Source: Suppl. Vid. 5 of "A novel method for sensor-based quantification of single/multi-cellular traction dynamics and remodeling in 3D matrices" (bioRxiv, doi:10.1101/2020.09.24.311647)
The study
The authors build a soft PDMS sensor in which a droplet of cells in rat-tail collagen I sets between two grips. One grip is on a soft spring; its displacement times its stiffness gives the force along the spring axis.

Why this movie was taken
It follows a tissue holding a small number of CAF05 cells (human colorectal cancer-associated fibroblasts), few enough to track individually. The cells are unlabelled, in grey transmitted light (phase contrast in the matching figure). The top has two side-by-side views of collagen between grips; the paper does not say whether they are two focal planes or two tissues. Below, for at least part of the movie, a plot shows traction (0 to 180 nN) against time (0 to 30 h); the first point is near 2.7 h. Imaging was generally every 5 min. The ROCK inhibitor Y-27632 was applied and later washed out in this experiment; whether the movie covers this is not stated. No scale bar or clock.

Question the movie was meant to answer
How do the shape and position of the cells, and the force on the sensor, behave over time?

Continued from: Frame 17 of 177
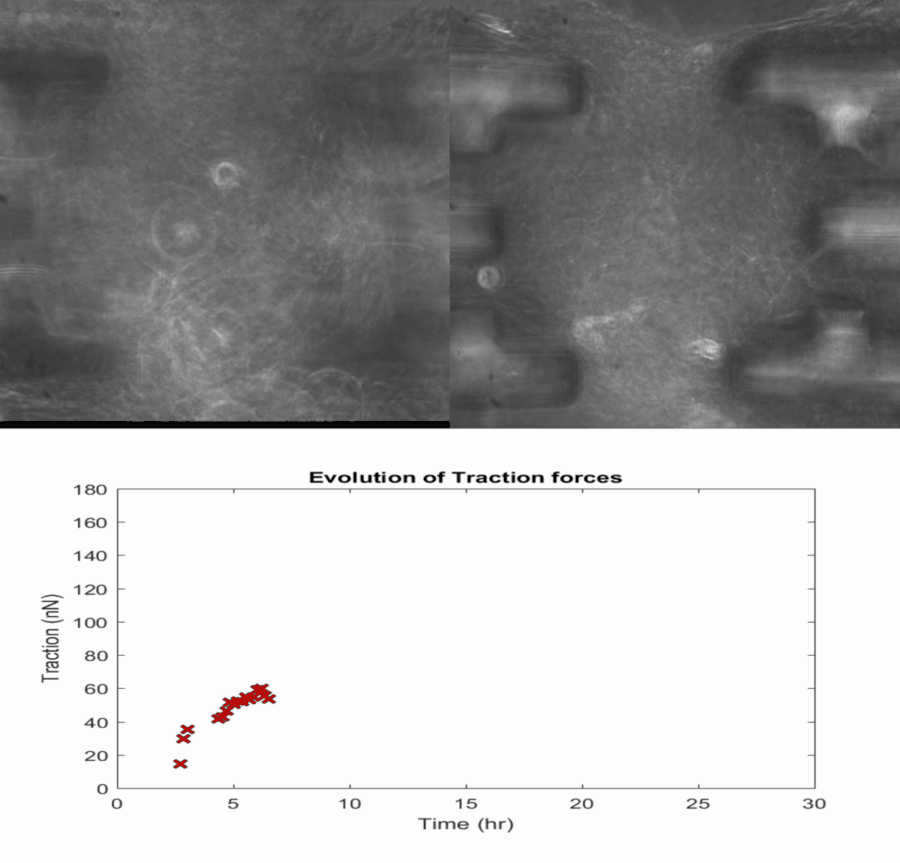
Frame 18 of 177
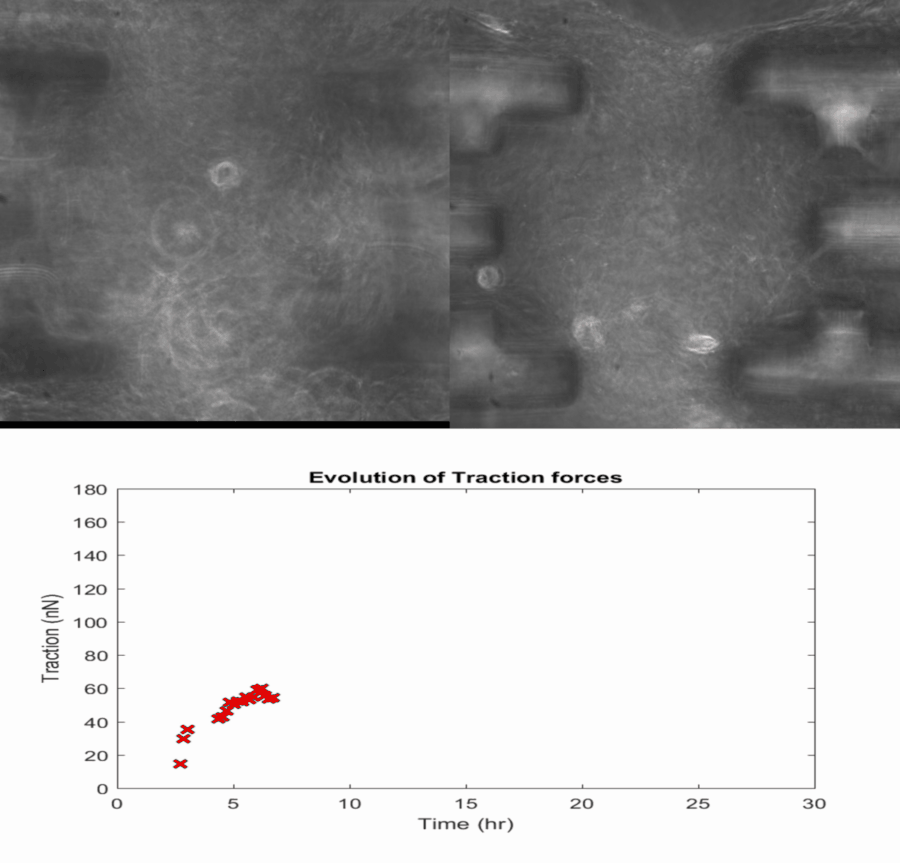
The tissue stops losing tension: traction reads about 54-55 nN at roughly 6.7 h, level with the last point, while the fibroblast I followed as an oblique streak changes sharply. A rounded, partly ringed body now sits at the end nearest the grips, with only a faint patch at the former mid-gel end. The cell has probably gathered its body toward the grip and withdrawn or thinned its rear, as a migrating fibroblast would; a depth change or two overlapping cells could look similar, although the nearby grips and round cell barely change. My earlier description of its elongated form as stable was therefore too strong.

The fibroblast beside the opposite grips tightens from an irregular patch into a bright, short spindle roughly along the force axis, suggesting polarisation. Neither change comes with a clear force step, whether set against this reading or against those about 1.3 h earlier, near 52 nN, which the trailing views more probably match. Their pulls may be small, offset by other cells, or passed on only slowly through the collagen.

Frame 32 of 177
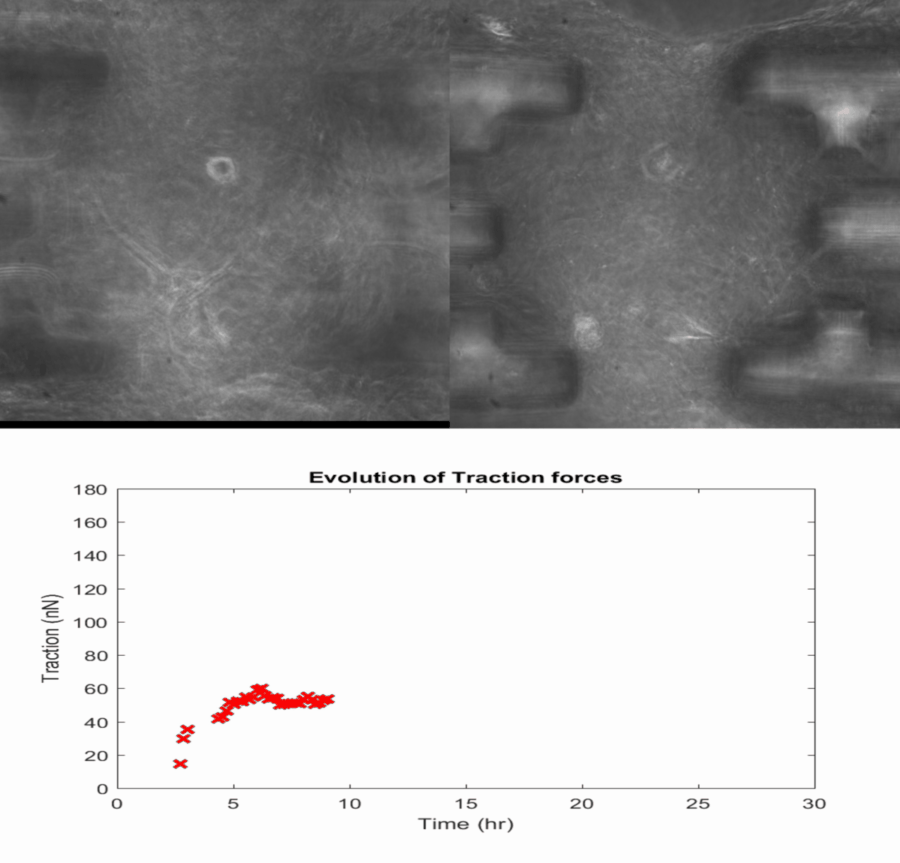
The tissue holds a plateau, with traction between about 51 and 55 nN from 7 to 9.1 h, while its fibroblasts engage the collagen much more visibly. In the view with the cluster, the ringed middle cell disappears and long straight strands progressively extend from its neighbourhood, forming a V. Because the views trail the plot, this is probably complete by about 7.7 h; tension was on the same plateau then, apart from the brief peak near 60 nN. The strands are probably thin protrusions, collagen bundles drawn taut along them, or both. They run oblique to the axis, so part of their pull would not load the spring. The cell above stays round.

In the other view, the round cell between the nearer grips gives way to faint irregular streaks over roughly an hour, consistent with delayed spreading, though it may have changed depth. The upper mid-gel cell, which had faded, returns as a ring with a bright, branched centre. The cell beside the opposite grips rounds up for over an hour, then becomes a slender spindle again; its earlier polarisation was therefore not lasting. It probably released and rebuilt adhesions. A steady total may thus hide turnover, with some cells gaining grip as others let go.

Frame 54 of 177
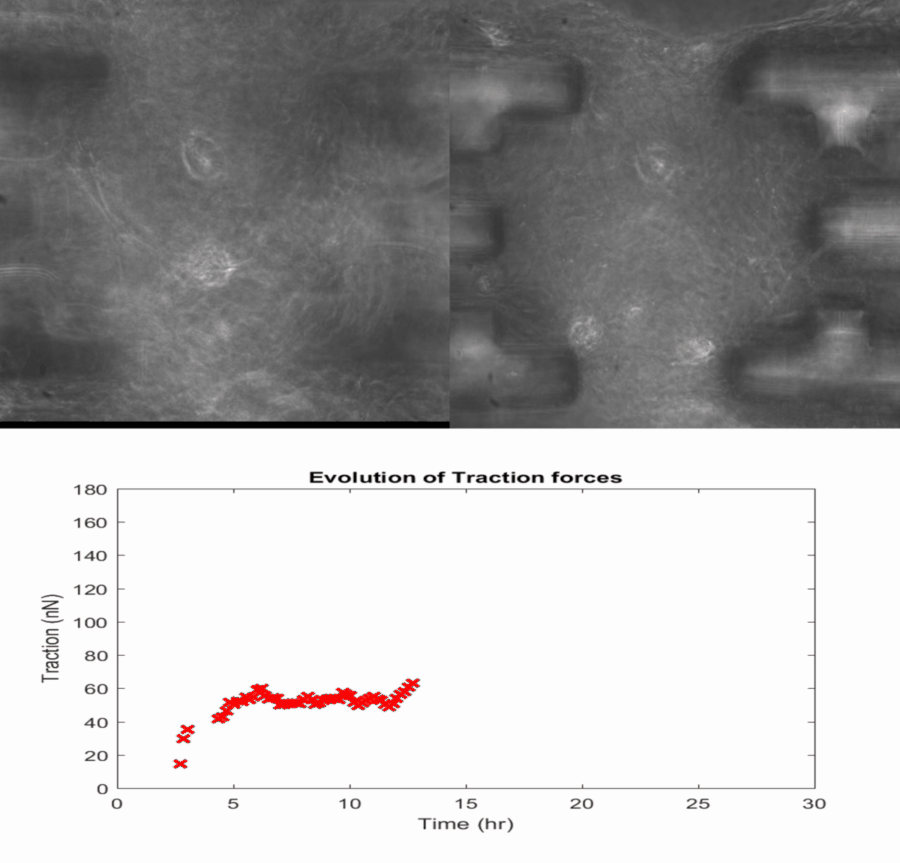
The tissue breaks its long plateau: traction wavers between about 49 and 58 nN until 11.9 h, then climbs in successive small steps to about 63 nN by 12.7 h, a new maximum. A run this consistent is unlikely to be scatter, and so late a rise probably reflects renewed actomyosin loading rather than gel settling. The moving grips have not yet advanced with it: the trailing views probably reach only about 11.4 h, so they show the cells just before the rise.

In the cluster view, one arm of the V disappears by about 8.7 h while material at its apex gathers into a compact, fibrous cell body. This cell then points away from the surviving strand, whose near end thins and separates. The cell has probably pulled in or released protrusions and repolarised, leaving aligned collagen, a stretched tail or both. The cell above finally loses its simple round ring and becomes a larger oblique oval, through spreading or a depth change.

The spindle beside the opposite grips shortens and fades for over an hour, then returns at about 11 h as thin, nearly axial lines reaching the grip, before gathering into a compact patch. This renewed grip seems to come before the rise and could prepare it, but timing alone cannot assign the force.

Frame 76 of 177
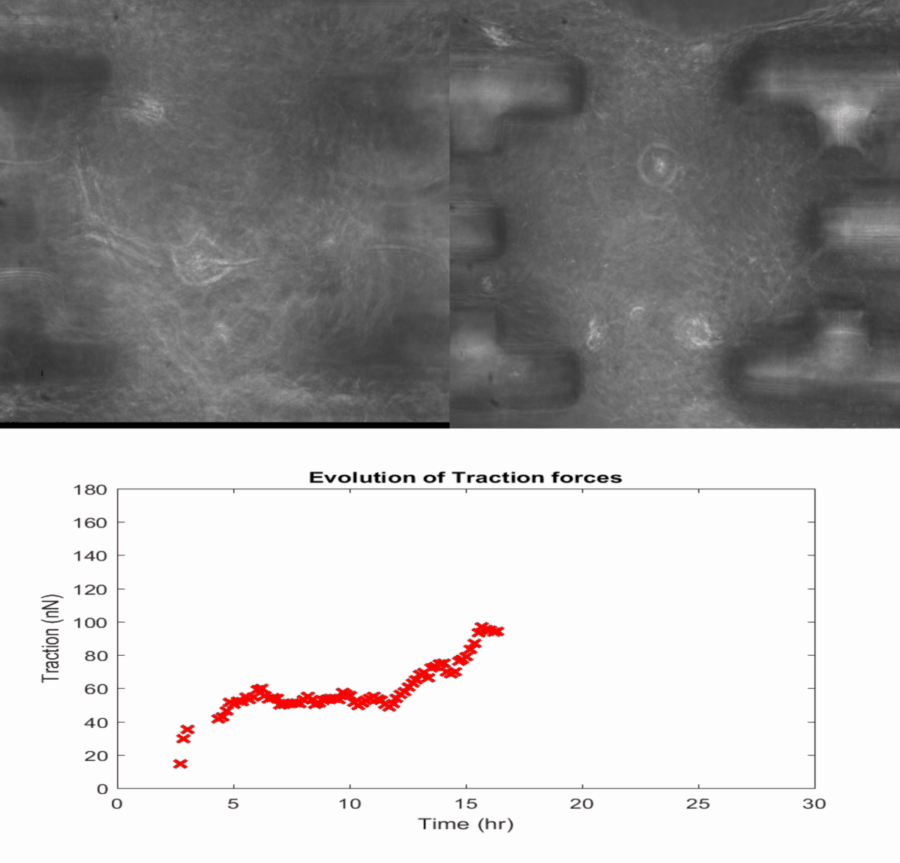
The tissue shifts into a stronger contractile phase: traction climbs from about 63 to 75 nN by 13.9 h, slips to about 69, then rises to about 97 nN by 15.7 h and levels near 94. This probably reflects actomyosin pull increasing on better-aligned contacts, with brief adhesion loss a possible cause of the dip. The moving grips advance too, but about eight readings behind the plotted force that is calculated from their displacement, so the views probably cover 11.4-15.0 h, when traction went from about 50 to 79 nN.

In the cluster view, the upper fibroblast sharpens into an oblique spindle as that rise begins, then moves along its own axis toward the nearby grip and becomes compact there. It travels against the advance of that grip, so this is polarisation followed by migration rather than carriage by the gel. Below it, the strand bends, and its lower arm swings toward the force axis and reaches the central cell again, while that cell keeps and lengthens its opposite, near-axial point. Such a line would load the spring better than the earlier oblique V. Because the strand persists and reshapes, I now think it may be a thin, living cell rather than leftover collagen.

In the other view, the cell beside the opposite grips forms a spindle only briefly, near 13.0-13.4 h during the rise, and is rounder before and after, so its axial shape does not track the force.

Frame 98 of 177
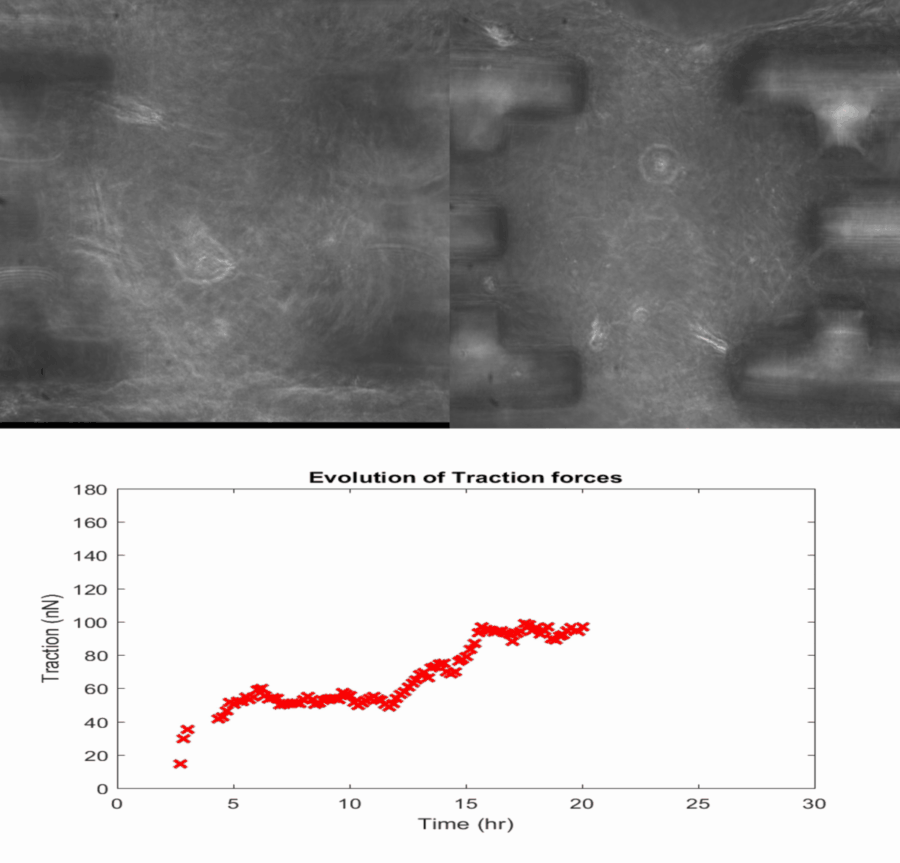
The tissue has reached a second, higher plateau: traction stays between about 88 and 99 nN from 16.4 to 20 h, ending near 97. Its fibroblasts nonetheless keep remodelling, so total pull is probably maintained by adhesion turnover across cells, by tension held in remodelled collagen, or both. The views, still trailing, probably cover about 15.0-18.7 h, and they show the moving grips making their advance and then nearly stopping.

In the cluster view, the lower arm of the thin, strand-like cell separates from the central cell at about 16 h, as force reaches the plateau, and short arms gather on the side facing the nearby grips. This continued reshaping supports a living cell. The central cell keeps its near-axial point until about 18.4 h, then becomes blunt, probably by retraction. Force does not fall with the first change, and with the second it slips only from about 97 to 90 nN, little more than the scatter. These lines therefore carry at most part of the pull. The upper fibroblast re-elongates obliquely.

In the other view, the fibroblast beside the opposite grips elongates, shortens, then forms a sharp oblique spindle reaching the grip, again without a clear force step. The upper mid-gel cell remains round.

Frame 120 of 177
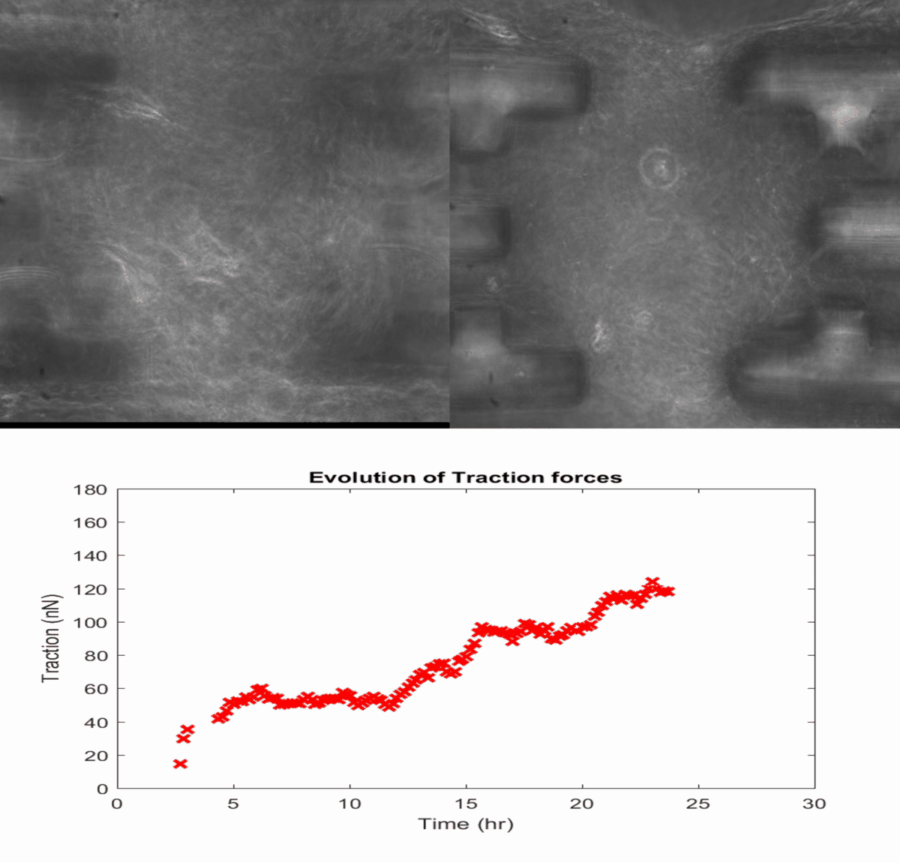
The tissue steps up to a third level of tension: traction climbs from about 97 to 115 nN between 20.3 and 21.3 h, then holds between 111 and 124 nN, ending near 118. Nothing resembles the collapse expected from ROCK inhibition. The moving grips show the same step some eight readings later, so the views probably cover about 18.7-22.4 h.

In the cluster view, the central fibroblast rebuilds its near-axial point within a reading or two, so its blunt shape was only a brief retraction. The point lengthens and splits into fine lines, is longest at about 20 h as the force begins to rise, and shortens from about 21 h as the rise is completed. A similar point also accompanied the previous surge, which partly supports its role in loading the spring. The cell looks ragged by the end, yet force stays high; remodelled collagen or other cells may hold the gain. The strand-like cell loses its upward arm and gathers into an oblique spindle, probably repolarising.

In the other view, the spindle beside the opposite grips shrinks to a remnant and then vanishes by about 20 h, before the rise, through retraction or a depth change. It is therefore unlikely to have driven the rise by a growing axial protrusion.

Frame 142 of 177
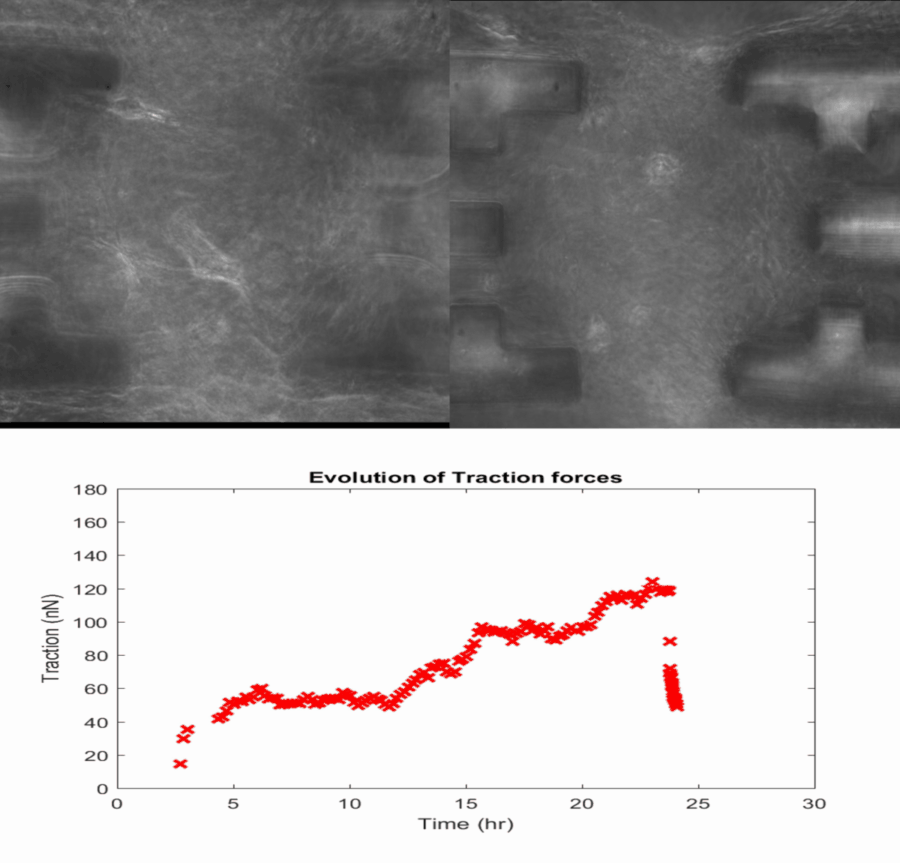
The tissue abruptly loses more than half its tension: traction falls from about 118 to 72 nN within minutes, then declines more gradually to about 49 nN by 24.1 h. Readings are now about a minute apart, as if a response was expected, so Y-27632 was probably added here. Blocking ROCK lets myosin light chain be dephosphorylated, releasing actomyosin pull; the slower phase may combine continued motor loss with viscoelastic relaxation of the collagen. A mechanical jolt during addition could contribute to the first drop, but less easily to the sustained decline. The views show the same response about eight readings late: a single flash, then grips drawing back toward the spring, first quickly and then slowly. That recoil confirms a real loss of pull.

Before the flash, while tension is still high, the central cell already sends a long, thin extension away from the strand-like cell toward the gel margin, so inhibition did not trigger it. As the grips recoil, the central cell broadens into a branched strap and the strand-like cell frays into fine lines. Neither rounds up, consistent with tension loss while protrusions and adhesions persist, though grips sharpen simultaneously, so refocusing may exaggerate this. The upper mid-gel cell's changed outline is equally uncertain. Remaining force may be residual contractility or tension stored in collagen.

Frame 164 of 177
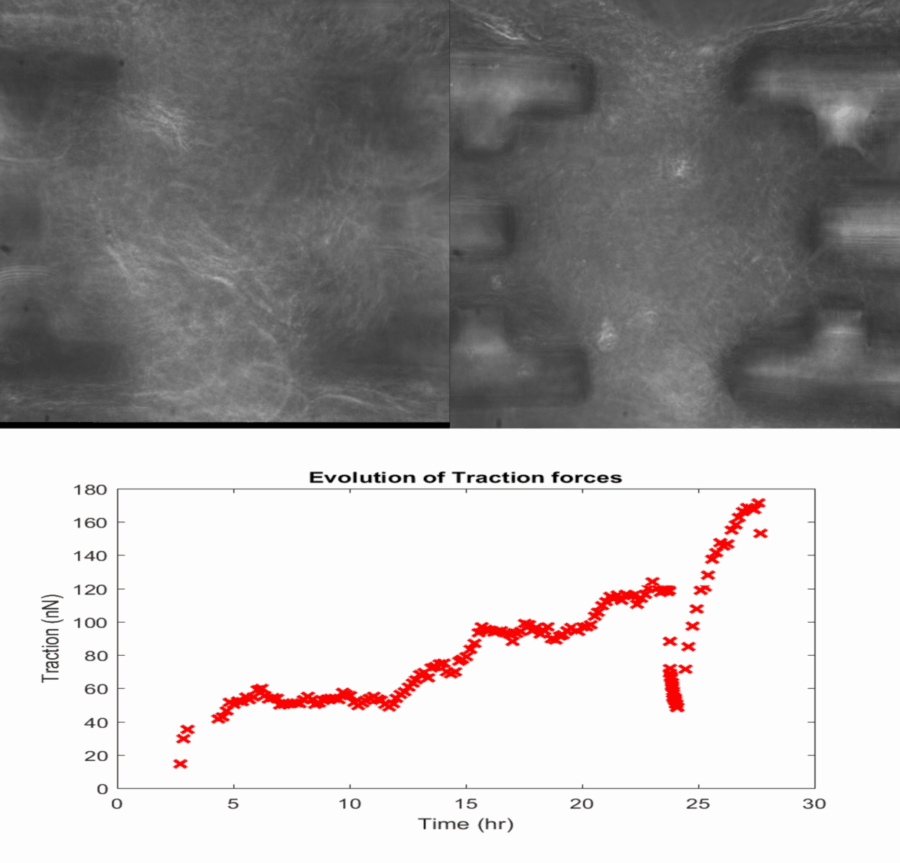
The tissue regains tension and overshoots: traction climbs from about 49 to 119 nN in roughly an hour, then more slowly to about 171 nN by 27.6 h. It first took about 20 hours to reach 119 nN. Passive collagen relaxation could not do this, so renewed actomyosin pull is likely, and the reversibility supports ROCK inhibition followed by washout in the short gap near 24.1-24.4 h. Protrusions still extended during inhibition may let reactivated myosin load more collagen; fresh medium or rebound Rho signalling could also contribute.

The trailing views first show the low-tension state, in which the fibroblasts hardly change while the grips creep back, as expected with views only about a minute apart. After a sudden dimming and refocusing, probably the washout, the grips turn around and advance steadily toward the opposite grips, carrying neighbouring cells, so the gel really shortens. During this recovery the central cell stays elongated as its long extension thickens into fibrous strands reaching toward the gel margin, where fibrils increasingly converge, suggesting collagen gathering. In the other view, the upper mid-gel cell becomes compact.

The last reading drops to about 153 nN; one point cannot distinguish a new disturbance from scatter.

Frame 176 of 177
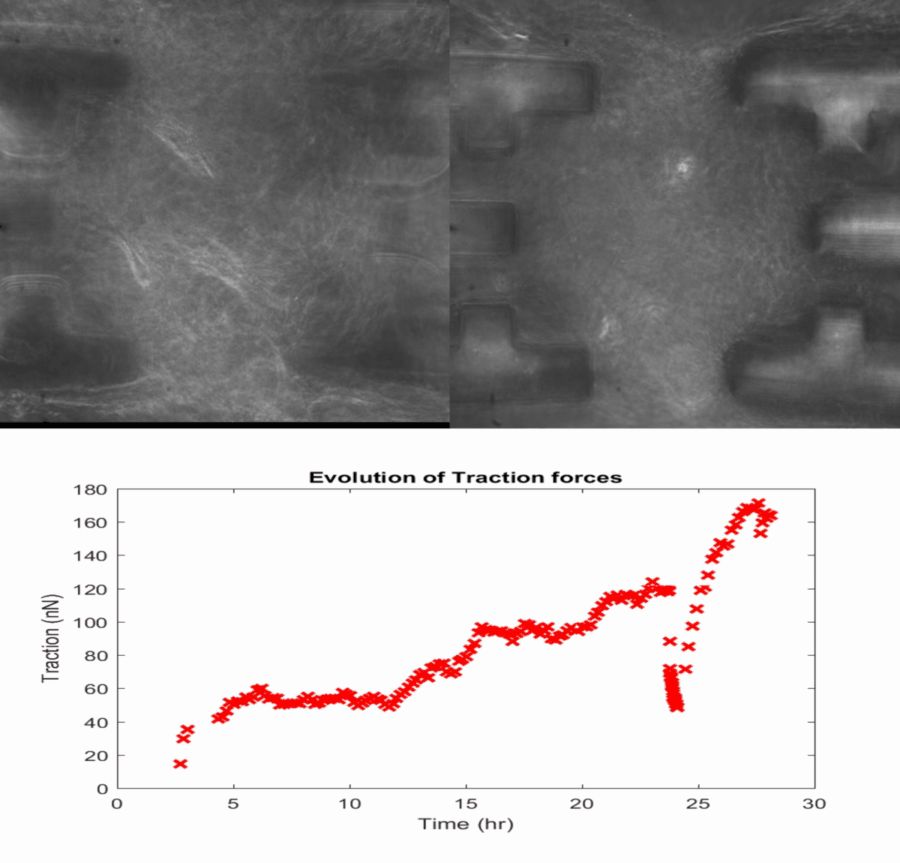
The tissue recovers from its brief dip and settles into a high-tension state: traction returns from about 153 nN to 160-166 nN, ending near 164 nN at roughly 28.1 h. The trailing views show a sudden refocus eight frames after the plotted dip, so the low reading was probably a disturbance or measurement error, not a new relaxation. Tension now sits about 40% above the level before the presumed ROCK inhibition, but no longer climbs steeply, and the advance of the grips has nearly stopped. Restored actomyosin pull may be approaching balance with the stretched collagen and spring, although these readings span only half an hour.

In the cluster view, the upper fibroblast turns from a frayed patch into a slender oblique spindle. It lengthens progressively before the refocus, so this is probably real repolarisation, with sharper focus only making it clearer. The strand-like cell becomes sharply outlined, with a distinct tip, only as the grips sharpen, so refocusing may simply reveal its shape. The central cell's long strands fade, partly at the same moment, so retraction is not secure. In the other view, the upper mid-gel cell stays compact and rounded, suggesting that engagement with the matrix remains uneven.

